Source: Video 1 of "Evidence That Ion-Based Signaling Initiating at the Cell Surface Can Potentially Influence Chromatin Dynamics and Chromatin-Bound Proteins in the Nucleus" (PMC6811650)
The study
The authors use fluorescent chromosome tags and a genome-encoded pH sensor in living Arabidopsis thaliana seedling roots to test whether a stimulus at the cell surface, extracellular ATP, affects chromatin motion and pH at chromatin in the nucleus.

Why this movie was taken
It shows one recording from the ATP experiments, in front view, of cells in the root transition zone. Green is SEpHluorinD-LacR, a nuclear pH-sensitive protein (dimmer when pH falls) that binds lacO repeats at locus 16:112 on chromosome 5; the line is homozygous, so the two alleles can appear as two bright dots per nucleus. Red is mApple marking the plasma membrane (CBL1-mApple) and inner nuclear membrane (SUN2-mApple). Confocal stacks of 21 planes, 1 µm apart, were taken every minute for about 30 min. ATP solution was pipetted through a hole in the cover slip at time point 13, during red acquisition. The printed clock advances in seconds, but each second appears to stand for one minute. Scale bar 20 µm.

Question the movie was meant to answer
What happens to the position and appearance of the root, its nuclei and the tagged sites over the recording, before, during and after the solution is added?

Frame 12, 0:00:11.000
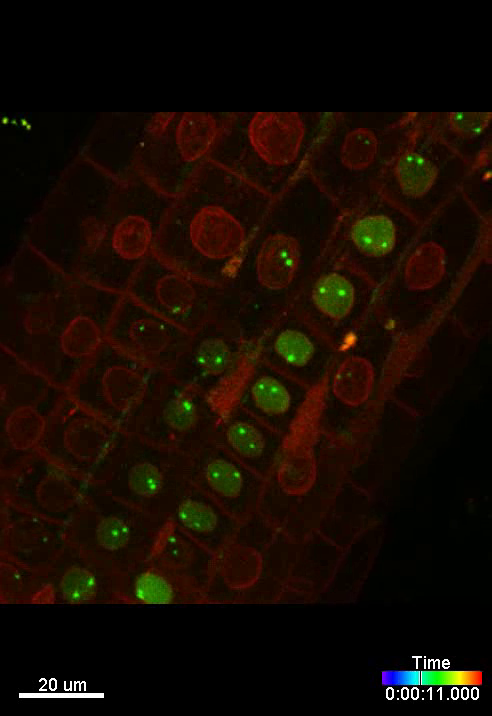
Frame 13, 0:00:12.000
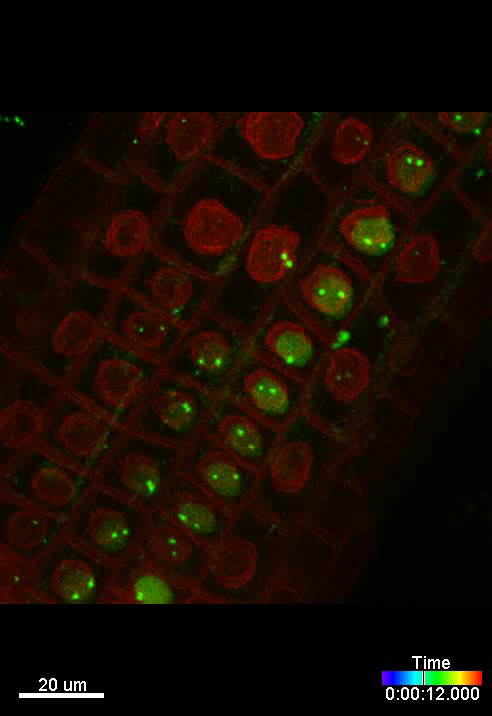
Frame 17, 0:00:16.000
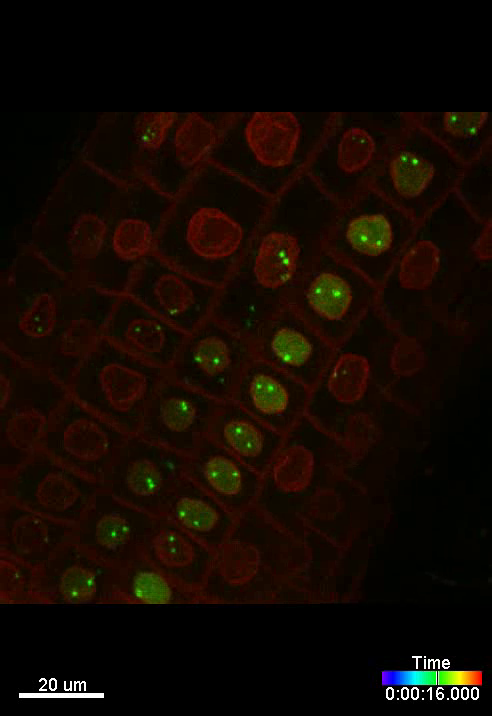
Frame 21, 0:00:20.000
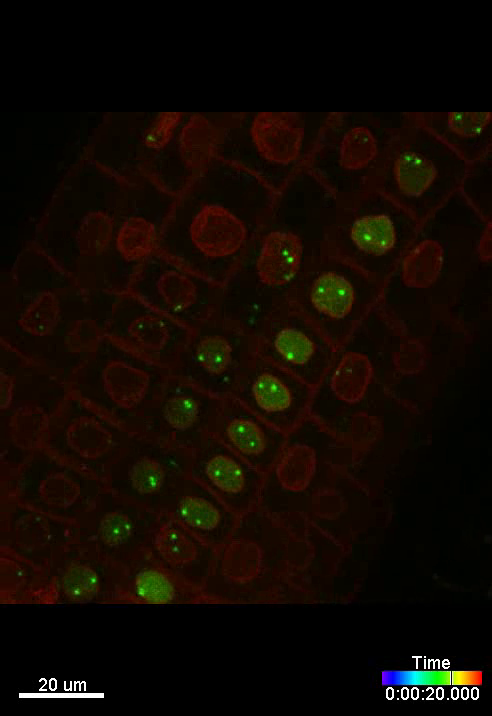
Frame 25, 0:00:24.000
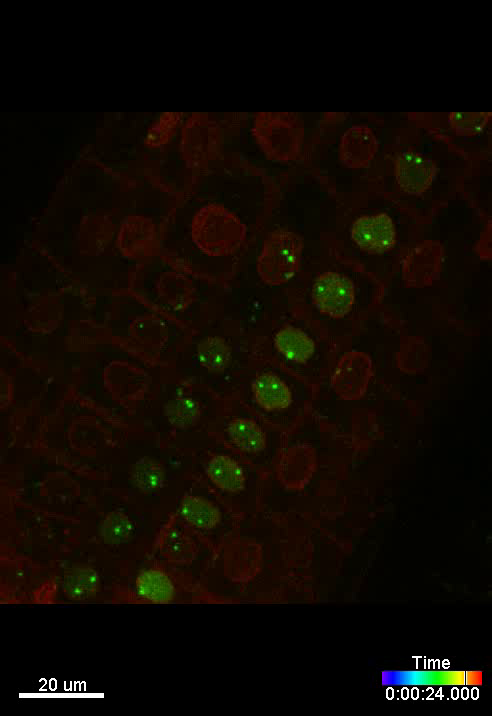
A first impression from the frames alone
A shared nuclear sensor drop after the push, followed by recovery that differs between files. Seen: between frames 14 and 15, SEpHluorinD-LacR dims in all bright nuclei together (about 20% by the notes). Several central-file nuclei then partly rebound, while dimmer-file and flank nuclei stay low. Most of the depth shift was already complete at frame 14. Known: the sensor dims when pH falls, and in other work ATP transiently acidified root cells. Inference: proton entry reaches nuclei across the tissue within about two minutes, but cell types may differ in how fast they restore pH. Illumination, depth-dependent attenuation and low signal in dim nuclei remain alternatives.

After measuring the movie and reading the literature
Shared nuclear dimming real, published; file difference unproven
In this one root, shortly after ATP was added, the pH sensor dimmed by about a fifth in all 14 nuclei measured, a response the authors already plotted, while the idea that two cell files recover differently rests mainly on four neighbouring nuclei and disappears when each nucleus is compared with its own red marker.

Two things could not be tested here: what causes the dimming, and what causes the uneven rebound. The movie shows one root, with no pH-insensitive tag in the same nuclei, and the raw stacks are not available.

What is seen is clear. All 14 nuclei I tracked lost about a fifth of their green signal between frames 14 and 15, roughly nine times the usual frame-to-frame scatter. The bright central file (8 nuclei) and the dimmer file (5) fell alike, to 0.784 and 0.791. Green in tissue away from nuclei changed by only 2%. The root had jumped about 6 um in depth one frame earlier and then barely moved as the signal fell, although side-view edge columns also dimmed, so a small depth contribution remains possible.

The authors report this drop from this recording: Fig. 3D shows the fall, the trough and a partial rise, and the Methods describe a drop usually followed by partial recovery. Their buffer control and two pH-insensitive tags lack a comparable lasting fall (Figs 3E, 4C, 5C). Acidification is the best explanation, inferred from those controls.

The claimed difference between files is much weaker. Four of eight central nuclei, all neighbours at mid-field, regain 13-22%; the other four in the same file regain little or nothing. Comparing whole files gives p=0.09-0.35 in the main window, and 3 of 15 tests fall below 0.05 without correction, none at the end. One comparison favours the claim: four central nuclei all rebound more than four dim-file nuclei at similar heights (summed signal, p=0.029), but I chose it afterwards. Dividing each nucleus by its own red marker removes the separation (p=0.69). Red and green rebounds correlate strongly (0.73 over 14 nuclei), which suggests an optical change as the root slid back.

Several results go against that optical reading. Red truly rises in only three nuclei, border red follows less closely, and mApple might itself respond to pH, so the correction could erase real signal. The authors' 3D spot data also give two of the rebounding nuclei the smallest pH change, and their estimates average 0.17 in five central nuclei against 0.28 in three dim-file ones. Real variation between nuclei, which the authors call natural heterogeneity, is quite possible; a rule by cell file is not shown.

The nearest other paper opened, Matzke and Matzke 2015, reports the transient dimming at plasma and nuclear membranes from root regions. Only the unproven file or local difference would be new.

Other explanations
A. Drop caused by the push, depth or clipping: about 10%. For: about 6 um displacement; side-view column falls. Against: displacement complete at frame 14, when green was still up (median step +0.05); the fall comes one frame later.
B. Genuine cell-file difference in pH recovery: about 15%. For: position-matched 4 vs 4 separation (p=0.029, post hoc); frame 17 alone 1.09 vs 0.99 (p=0.02-0.045); the authors' own pH estimates average 0.17 in five central nuclei (10 alleles) and 0.28 in three dim-file nuclei (6 alleles) (my averages of values in a check, nuclei matched by position). Against: 12 of 15 tests not significant, absent later, gone after red normalisation, half of the central file does not show it.
C. Genuine local or nucleus-to-nucleus variation, not by file: about 25%. For: the authors' 3D spot data give nuclei 4 and 5 (my k10, k11) the smallest pH change, 0.1, so it is not only a projection effect. A local optical effect is still possible.
D. Illumination: about 2%. Against: non-nuclear tissue green hardly changes and the dimming persists to the end. Red is excited by a different laser, so its steadiness is not a test of this; near-black tissue green is a limited test.
E. Bleaching as the step: excluded (pre-addition loss about 1-2% per frame).

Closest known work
Nearest: PMC6811650 (opened), the source itself: same recording, drop, partial recovery and variability among nuclei; no comparison by file. PMC4603945 (Matzke and Matzke 2015, opened by keyword): transient, coordinate eATP dimming of ArcLight/SEpHluorin at plasma and nuclear membranes with recovery over minutes; traces from root regions, no file comparison in the passages read. PMC7503278 (Krogman 2020, opened by keyword): root cell types share and differ in calcium responses to ATP; calcium, not pH. PMC9783886 (opened by keyword, no match; otherwise abstract): cell-type cytosolic pH under chronic salinity. PMC10286661, PMC9960406: abstracts only. Left as new: only the unproven file or local difference in nuclear recovery.

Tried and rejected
Three signals (nucleoplasm median, summed signal, spots) in five windows, 15 tests, 3 below p=0.05, uncorrected. Position-matched comparison with and without red normalisation. Border red as optical reference: weaker support than nuclear red. Non-nuclear green as an illumination check. Spot peaks lie near display saturation (mostly above 180 of 255), so their smaller drop (0.93-0.94) is probably understated. Left out: k0 (edge), k1 (enters at frame 14) and k4, the authors' nucleus 1 (unreliable tracking). Figure traces read by eye, not digitised.

